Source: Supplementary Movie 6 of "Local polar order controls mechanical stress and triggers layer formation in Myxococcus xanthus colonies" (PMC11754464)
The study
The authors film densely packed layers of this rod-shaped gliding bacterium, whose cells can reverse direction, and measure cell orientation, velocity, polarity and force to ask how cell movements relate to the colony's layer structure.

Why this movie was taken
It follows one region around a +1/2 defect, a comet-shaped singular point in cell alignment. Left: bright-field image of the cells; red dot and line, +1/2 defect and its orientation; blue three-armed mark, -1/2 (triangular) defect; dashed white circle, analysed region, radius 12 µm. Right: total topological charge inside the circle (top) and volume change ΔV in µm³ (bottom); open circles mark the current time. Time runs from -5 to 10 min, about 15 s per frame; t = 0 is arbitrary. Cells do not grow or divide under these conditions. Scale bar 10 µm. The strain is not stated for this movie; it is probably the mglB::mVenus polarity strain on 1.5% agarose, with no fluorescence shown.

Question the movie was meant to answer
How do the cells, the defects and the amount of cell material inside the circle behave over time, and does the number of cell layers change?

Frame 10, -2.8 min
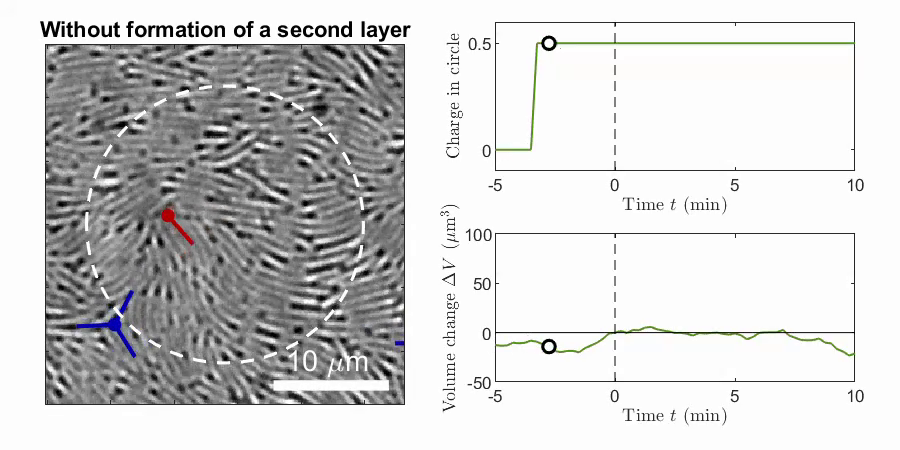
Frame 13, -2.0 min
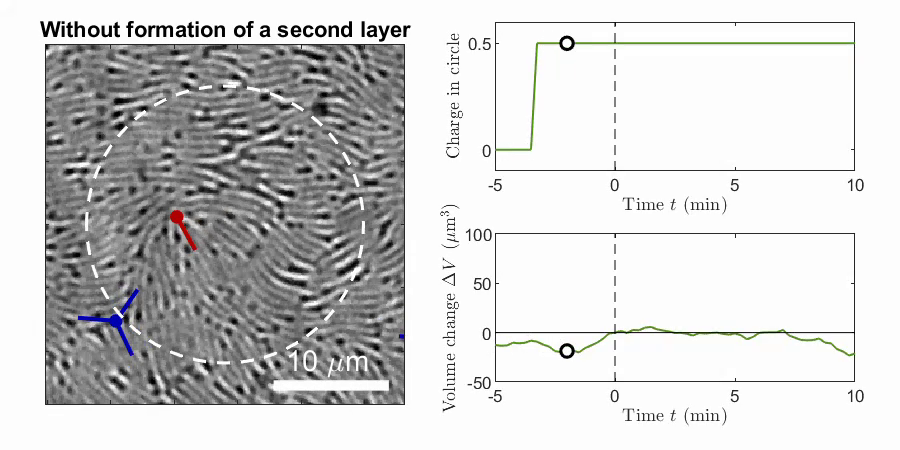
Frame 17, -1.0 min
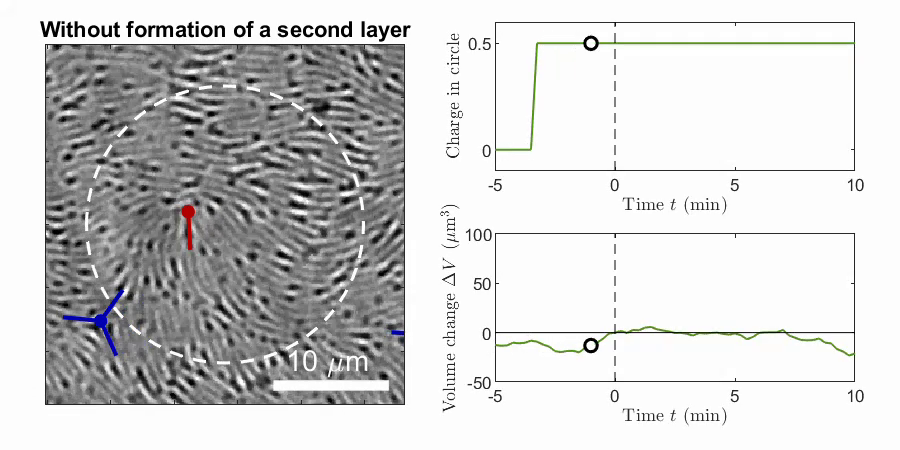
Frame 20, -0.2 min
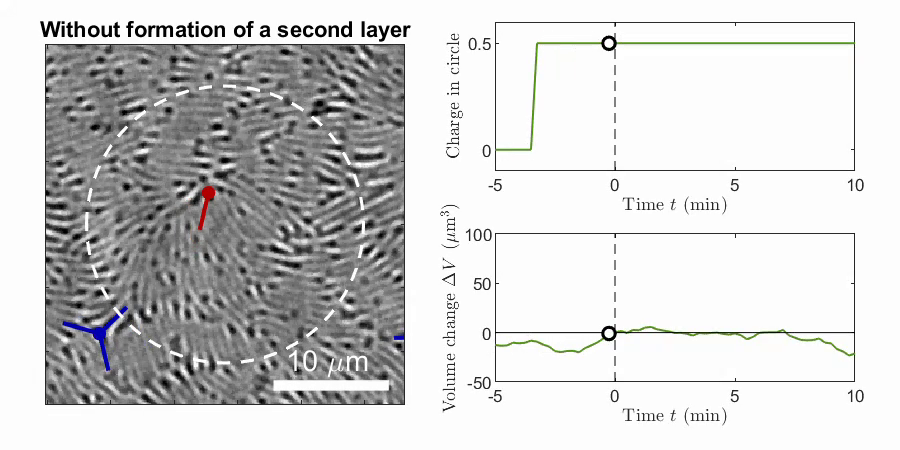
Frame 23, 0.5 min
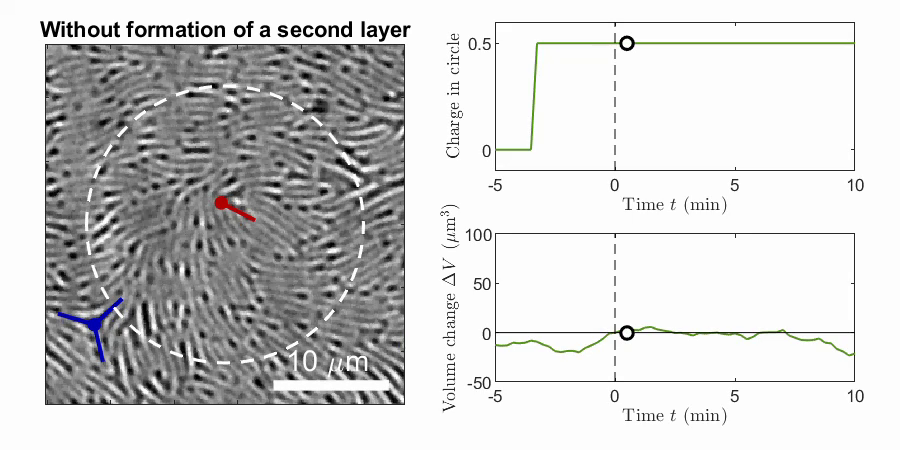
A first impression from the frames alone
The core makes one long sideways crossing that continues while the comet axis turns, so its 'retreat' may not be a reversal. Seen: between about -2.8 and 4.2 min the core crosses roughly 10 µm in much the same direction relative to the substrate, about 1.4 µm/min on average, despite jitter. Around 0 to 0.5 min the comet axis turns by about 75°. The same travel direction then counts as tailward rather than sideways or headward. My notes treated the tailward phase as a reversal of self-propulsion, but the fixed-frame track suggests a steady drift with the axis rotating beneath it. The core then comes back until about 7 min and goes out again by 10 min. Inference: a slowly varying local stream of cells, perhaps a polar patch that reverses after several minutes, may steer the core more than extensile self-propulsion along its own axis does.

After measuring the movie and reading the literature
Comet defect crosses sideways, partly with local flow
In one movie a comet-shaped defect in a bacterial layer crossed about 10 µm in nearly one direction while its axis turned, but nearby cells changed from moving towards its head to moving towards its tail midway, so it was not one steady drift.

A comet-shaped (+1/2) defect in a layer of gliding rods is expected, on average, to move towards its head. Here the first reader saw a long sideways crossing during which the axis turned, and proposed that the tailward retreat was a change of label, not a reversal.

The track is confirmed for this one defect. The authors' mark and my own director field both give about 10 µm between -2.75 and 4.25 min at 1.4 µm/min, while the tail turned by 60-77°. Drift is excluded. Shuffled tracks produce runs this long in 6-8% of cases, so the length is not remarkable.

The evidence against a simple flow-carried reading comes first. Core motion tends to come before flow, not after it. Patch matching finds flow clearly of the core's sign in 4 of 8 phases; in 3 flow cannot be told from zero, and in 1 it is headward while the core moves sideways. The core outruns the flow by about 1.5 times. Movie 7 shows no clear link, whereas Movie 5 does (r 0.80): 1 of 2 other movies. No other movie with marked defects, 0 of 3, shows a sustained tailward crossing.

What remains is a coupling. Within 1.5 µm of the core, flow explains 0.5-0.6 of core velocity in-sample, against under 0.1 for the axis; the link weakens but persists away from the marker. And the stream was not steady. Cells around the core moved weakly headward before 0 min and tailward from about 0.5 to 4 min, by two methods. So the tailward leg coincides with a real change of flow in both frames, which speaks against the steady-drift reading. The reader was right that the axis alone is a poor guide here, but 6 of 6 Movie 1 tracks average headward.

Seen: the track, the axis turn, the change of flow and the correlation. Untested: what causes what, and whether polarity or reversals changed the flow. Director rotation moving the core, with flow following, is nearly as likely as flow carrying it.

The source paper already says that polarity drives flow near defects, plots flow lifetimes and broad defect velocities with tailward values, and shows this region in Fig. 2. Theory has defects ride the flow at their core. What is left as new is one core track compared with its own axis and flow: a single case of a known kind. Many defects with polarity imaged would decide it.

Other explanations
1. One steady substrate-frame drift with the axis turning beneath it (first reader): about 10%. For: net heading nearly constant; flow near the core somewhat more persistent in the lab than in the comet frame (0.61 against 0.48 at 2 min). Against: flow direction near the core went from 121-136° to 5-14° at about 0 min with a change of comet-frame sign, and the first third was not carried by flow. 
2. Extensile self-propulsion along the axis alone, in this interval: under 5%. For: 6 of 6 Movie 1 tracks average headward (pooled 0.57 µm/min). Against, here: axis R2 0.04-0.10, mean tailward core velocity about zero, a long tailward leg. 
3. Director rotation moves the core, and flow follows or shares the cause: about 40%. For: core tends to lead flow; the core outruns flow by 1.4-1.7 times within 1.5-3 µm; frames 10-19 lack carriage; weak sideways correlation (r 0.28). Against: tailward correlation r 0.73 in the marker-free region; flow and core agree during the tailward leg. 
4. Pure jitter: about 5-10%; shuffled p 0.06-0.08 does not exclude it for the track length, but it would not predict the flow correlation. 
5. Stage drift or marker error: excluded.

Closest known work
Nearest, opened: PMC11754464 (source). Same material; polarity drives flow near defects, and defects often move tailward. Left as new: only the single-defect core track set against its axis and local flow. 
PMC8791053 (opened in passages): theory in which flow at the core advects a +1/2 defect, along its axis when isolated. Same principle; no polar fluctuations, and it does not give the sideways walk. 
PMC10019763 (abstract only): +1/2 defects self-propelling in contractile myoblast sheets. 
PMC9894751 (abstract only): passive half-integer defects steering gliding microtubules. 
Copenhagen et al. 2021, the source's reference 14, was not found in the searches and not opened.

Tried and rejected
Drift and mis-tracking: rejected. Moving-marker bias: rejected, 0.02 µm/min. Steady rightward stream throughout: rejected by early flow. Lab-frame core autocorrelation as a discriminator: too close to call. A full flow-reversal cycle including the return leg: not claimed, since patch matching gives +0.01±0.12 and +0.06±0.12 there. Flow as proven cause: dropped because the lag goes the other way. Flow vectors near the scale bar are inpainting artefacts, excluded near the core. Not run: Movie 1 flow (director bars cover cells), polarity in this movie, non-reversing mutants, many-defect regression.

